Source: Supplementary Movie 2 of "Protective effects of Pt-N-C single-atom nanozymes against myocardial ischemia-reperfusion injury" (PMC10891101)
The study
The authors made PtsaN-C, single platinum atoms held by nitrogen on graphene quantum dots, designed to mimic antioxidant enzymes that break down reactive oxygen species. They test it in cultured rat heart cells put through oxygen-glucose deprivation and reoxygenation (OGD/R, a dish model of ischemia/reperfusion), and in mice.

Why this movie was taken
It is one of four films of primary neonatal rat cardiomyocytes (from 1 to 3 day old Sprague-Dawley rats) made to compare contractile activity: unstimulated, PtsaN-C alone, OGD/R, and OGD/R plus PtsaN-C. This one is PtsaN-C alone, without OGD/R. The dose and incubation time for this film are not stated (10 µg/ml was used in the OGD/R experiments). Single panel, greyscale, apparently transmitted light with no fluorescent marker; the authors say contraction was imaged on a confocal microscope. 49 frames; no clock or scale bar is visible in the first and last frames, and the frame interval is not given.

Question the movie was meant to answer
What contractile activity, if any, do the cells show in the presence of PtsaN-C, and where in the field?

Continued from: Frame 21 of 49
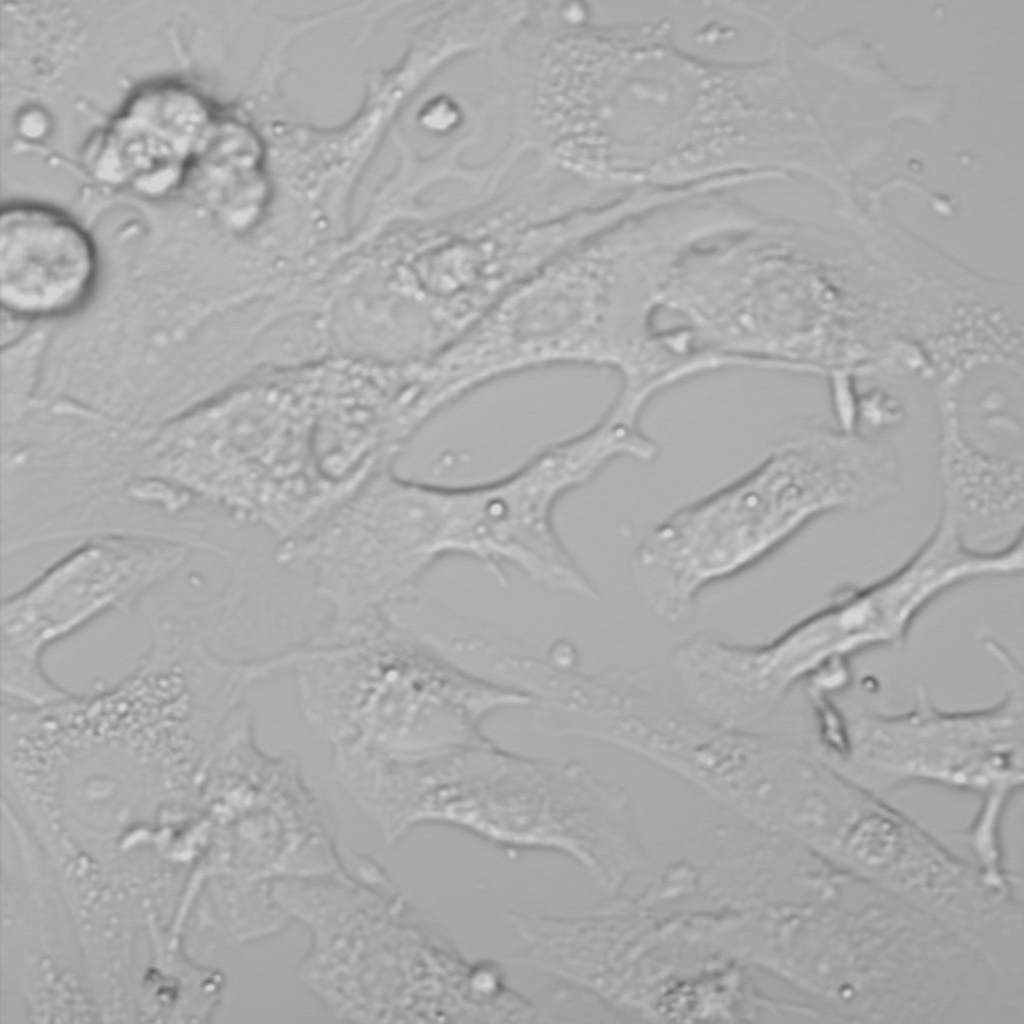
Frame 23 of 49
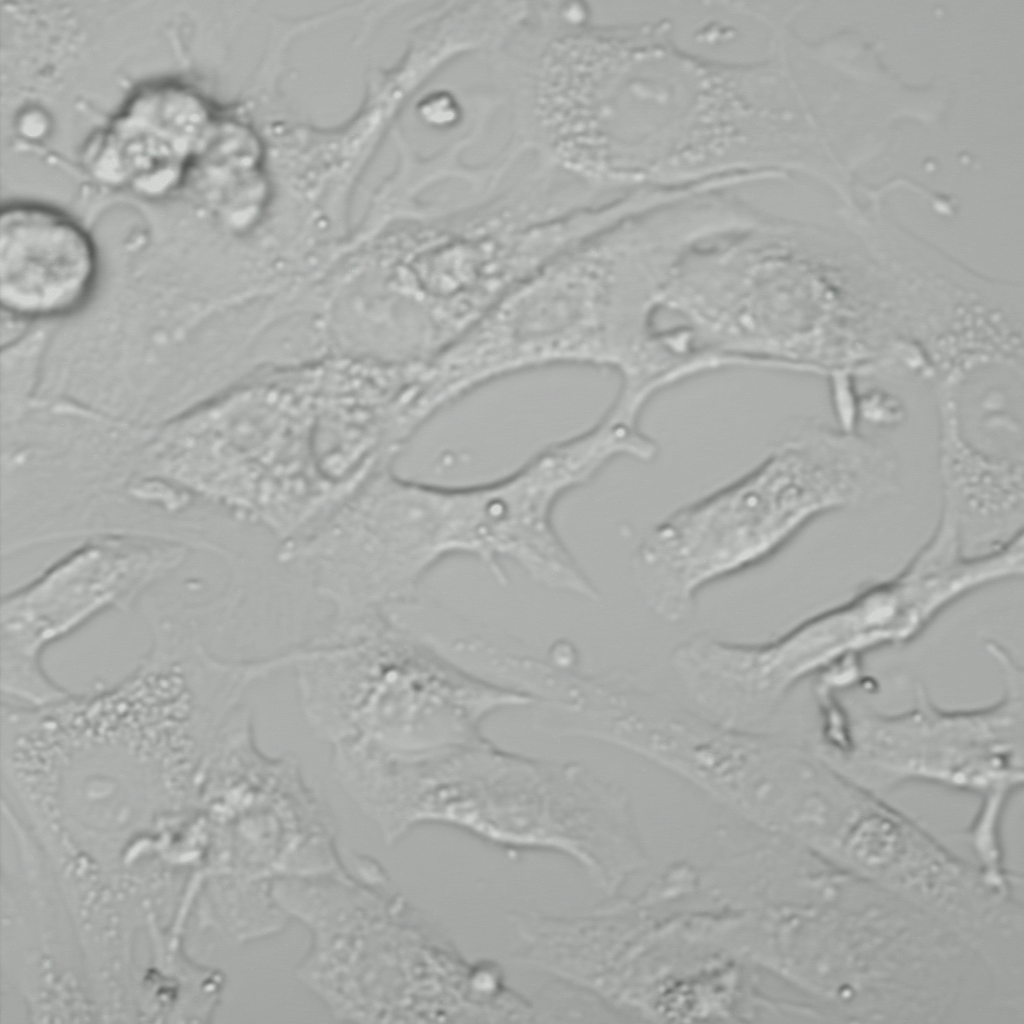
The middle of the network contracts, and the branched, elongated cell moves most. Its body abruptly shifts toward its branched end, carrying the bright central mass and the material on its flank, while the outgoing arm straightens and the broad opposite foot gives only slightly. Calcium-triggered myofibril shortening would explain this sudden, directional pull better than slow membrane remodelling; whether the cell shortens itself or is partly drawn by a neighbour beyond the field is unclear.

It does not act alone. The lower edge and foot of the isolated straight-sided cell shift inward, the lower edge of the cell beneath the oval gap shifts the same way, and the elongated cell at the far side of the field moves slightly. All of this begins at the same straight level, leaving the upper part of those same cells in place, so the beat probably started as the confocal scan reached that line. The stillness of the sheet above says nothing about its activity, because it was recorded before the beat. Cells lower down, including the arched neighbour of the lower-left myocyte, move only a little, probably because they were scanned during relaxation. Relaxation of the branched cell has yet to be seen.

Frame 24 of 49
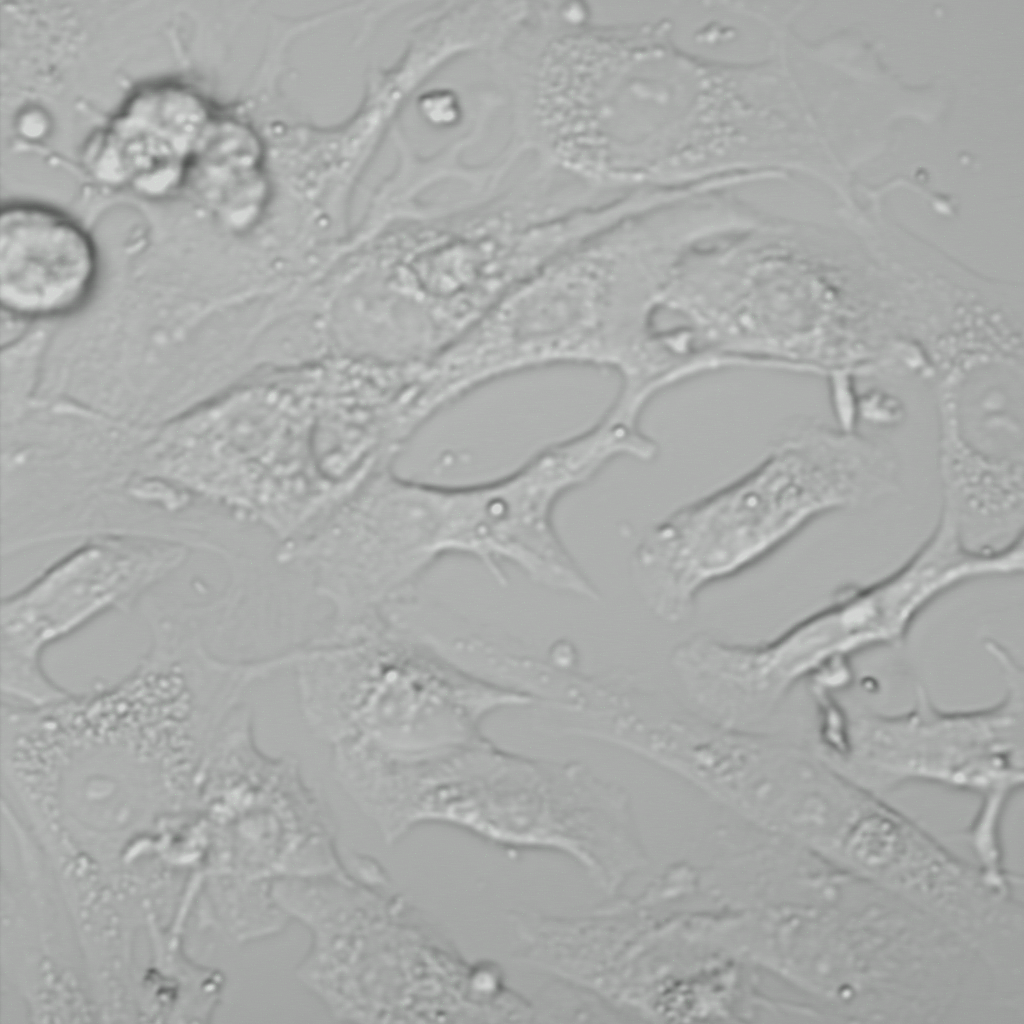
The branched, elongated cell relaxes, completing the beat that the previous frame caught. Its bright central mass slides back toward the anchored foot, its arm bends back into a curve, and the corner where the arm leaves the body sharpens again. The material stuck to its flank moves back with it, whereas the nearby free bead stays put, so this is not stage drift. As calcium returns to the sarcoplasmic reticulum and cross-bridges detach, stretched adhesions and elastic proteins such as titin would recoil the cell.

The lower edge and foot of the isolated straight-sided cell, the cell beneath the oval gap and the elongated cell at the far side return in the same interval. Cells without obvious direct contact therefore moved out and back with the branched cell, which favours a shared electrical trigger, perhaps through thin processes or flat cells between them, over one cell tugging its neighbour. In other cultures, fibroblasts can connect cardiomyocytes electrically [PMC3123623]. Passive pulling through the sheet still cannot be excluded for the smaller movements.

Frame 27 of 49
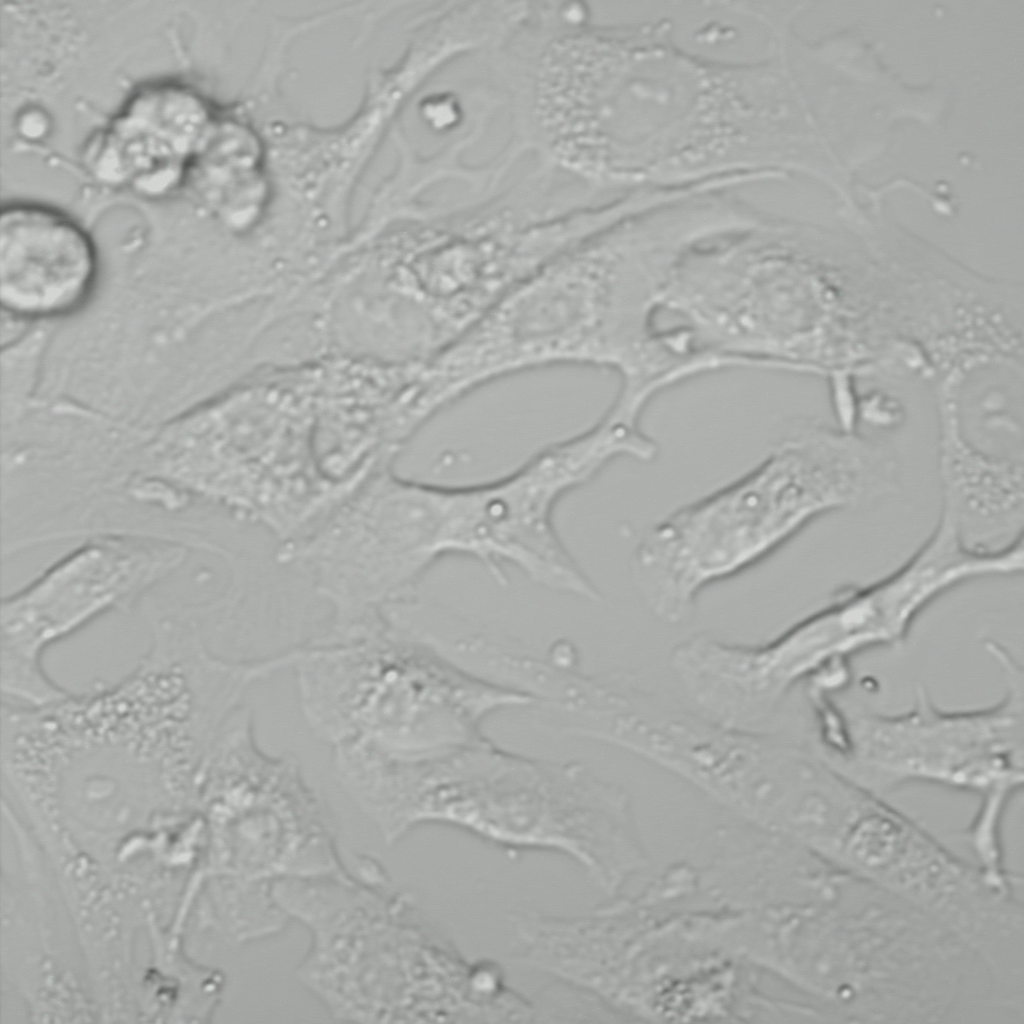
The branched, elongated cell rests after its probable twitch. Its bright central mass, curved arm and anchored foot hold their positions through the interval, so the cell has settled at its relaxed length rather than creeping onward. That supports elastic recoil after a brief contraction over migration, in which the body would usually keep its displacement. Calcium is presumably low and most cross-bridges detached, but no second beat follows, so the cell is either slow and irregular or beating unseen between frames. A single tug from a neighbour also remains possible.

The isolated straight-sided cell and the cells around the oval gap stay still, so no delayed contraction spreads through the network.

The folded, refractile material between the lower-left myocyte and its neighbour becomes more open and jagged while both cell bodies hold their shape. This is probably local membrane remodelling, or loosely held debris shifting, rather than a beat.

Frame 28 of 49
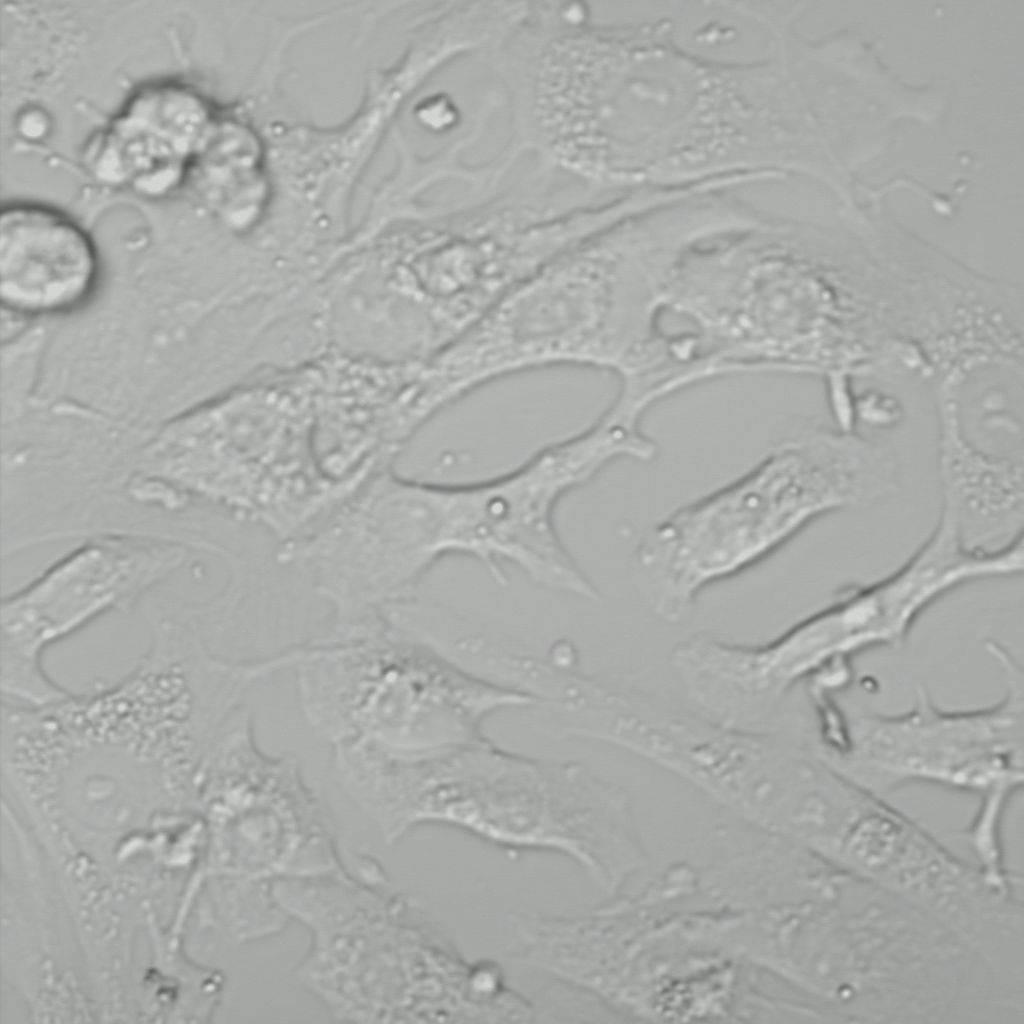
The upper sheet contracts again. The cell at the upper right of the oval gap shifts strongly, its folded margin and the rod on its opposite side drawing toward the nucleus, and the gap narrows as its two rims approach each other. The broad flat cell is pulled taut, so its wavy ridge fades, and the large rounded cell is displaced with it. The same group moved at frame 12, which makes a recurrent, coordinated beat more likely than independent remodelling of a margin, a ridge and a rounded cell.

The movement starts along a straight level that passes through the rounded cell: its upper part is unmoved and its lower part is displaced. A cell does not contract along such an edge, so the beat probably began while the confocal scan was crossing it. Lower down, the branched cell is shifted slightly toward its branches and the isolated straight-sided cell only marginally, as expected if they were scanned while already relaxing. Which cells generate the force and which are carried by the sheet remains uncertain.

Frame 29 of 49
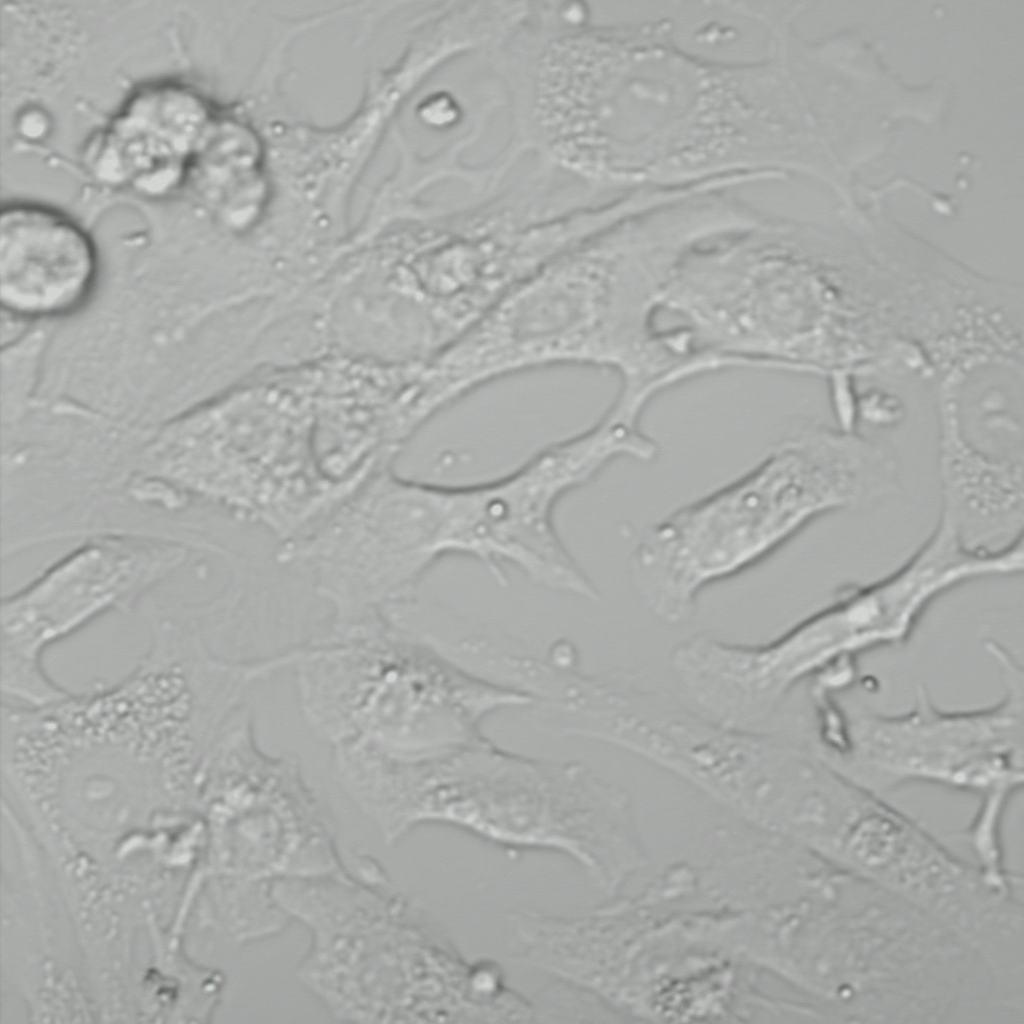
The upper sheet relaxes while the branched cell beats on its own. The folded margin and the rod above the oval gap move back away from the nucleus, the gap widens, the rounded cell recovers its place, and the broad flat cell's wavy ridge returns along the same path. The ridge was pulled taut by the beat and has now gone slack again as tension falls.

The branched cell then shifts toward its branches again, carrying its bright central mass, its flank material and, slightly, its foot, while the free bead stays put. Its outer arm, which lies above the level where movement begins, has not moved, so this contraction probably started as the scan crossed the cell. Only this cell moves clearly; the isolated straight-sided cell, partly crossed by the same scan, stays still. The branched cell was already returning from the network beat one frame earlier, so this is a separate, weaker contraction about 1.3 scans later. It may have its own pacemaker, or an early extra beat triggered by incomplete calcium recovery, but neither was measured.

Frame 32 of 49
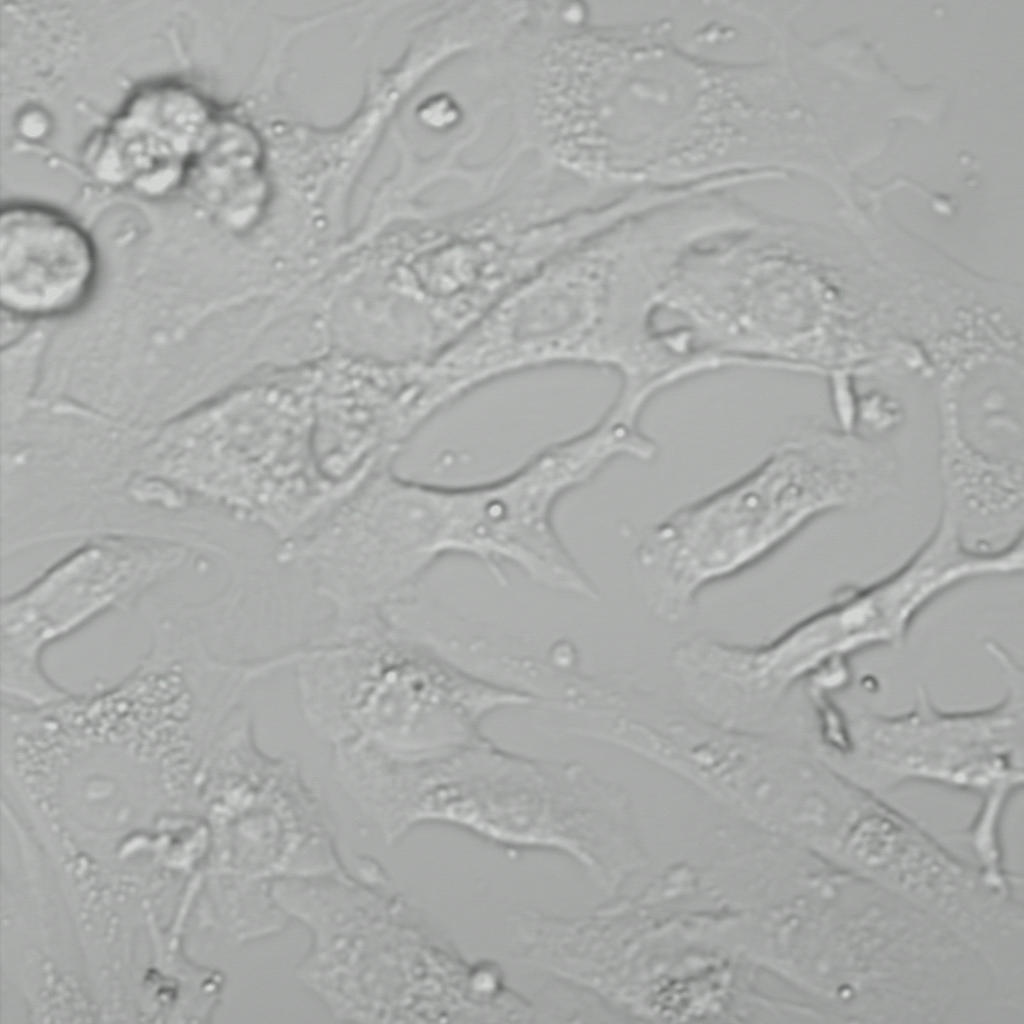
The branched, elongated cell relaxes from its solitary beat. Its bright central mass and the material on its flank slide back toward the anchored foot in the first frame of the interval, the corner at its arm softens, and the cell then holds that resting position. The nearby free bead stays put, so stage drift is unlikely. The prompt return confirms that the preceding shift was a twitch and not migration. Its smaller size may mean a weaker contraction, as expected when a cell is reactivated soon after a beat and its calcium stores have had little time to refill, but the scan may also have caught only part of it.

The rest of the network is at its resting length. The cell at the upper right of the oval gap, the isolated straight-sided cell and the slack ridge of the flat cell all hold still, so the extra beat did not spread visibly. Beside the rounded clump, the small bright fold rounds into a loop, either remodelling or turning as a tethered fragment.

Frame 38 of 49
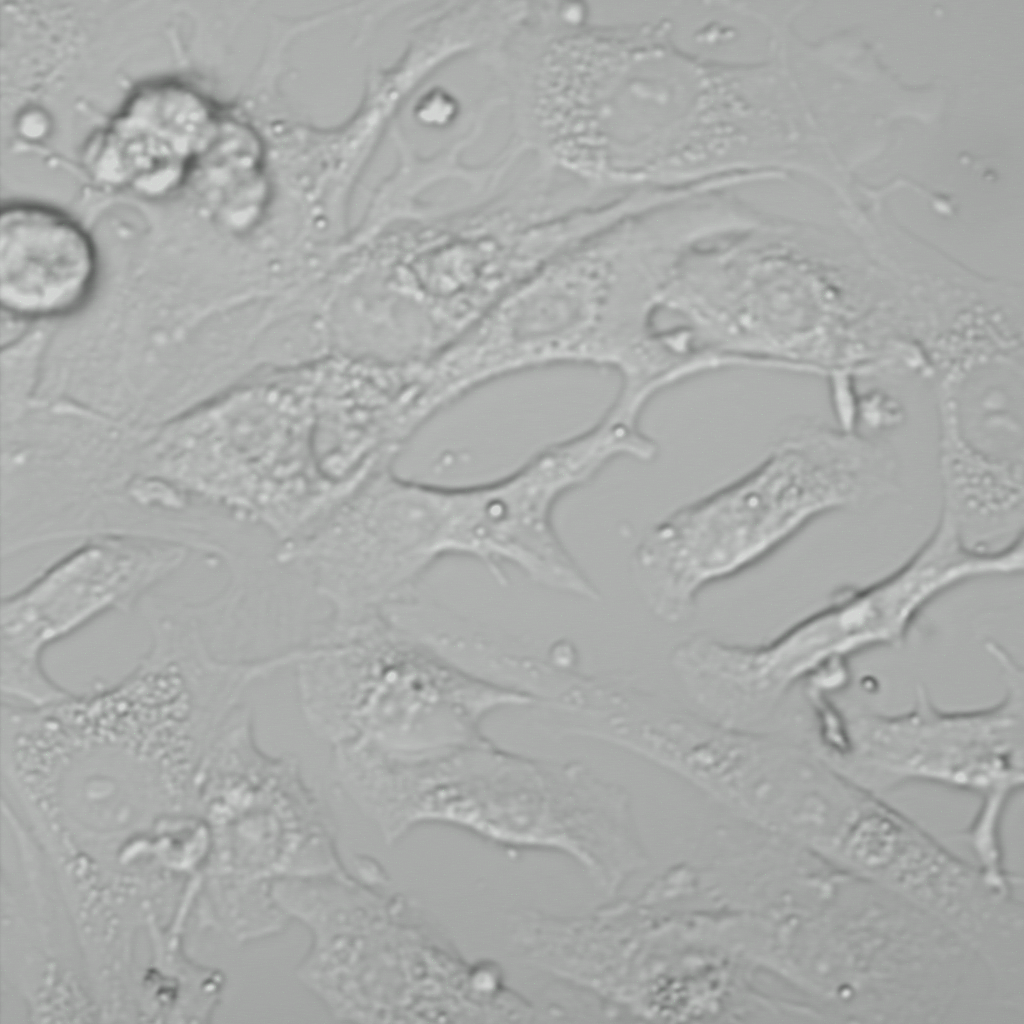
The network rests through this interval, with no new beat visible. The branched, elongated cell keeps its bright central mass, curved arm and anchored foot in place at its relaxed length. The cell at the upper right of the oval gap holds its folded margin, nucleus and attached rod steady, the isolated straight-sided cell does not shorten, and the flat cell's ridge stays slack. After beats at frames 12, 23 and 28, this long quiet stretch shows that the recorded beats are unevenly spaced, although contractions falling between scans could be missed. It cannot be read as a true rate or a PtsaN-C effect.

The slower activity is at surfaces. The jagged fold between the lower-left myocyte and its neighbour rounds into a smoother loop while both cell bodies hold still, probably by membrane remodelling, although loosely tethered debris could turn this way. The small refractile body above the network also changes outline without a matching movement of the cells beneath, so it is more likely rocking loosely than being pulled by a beat.

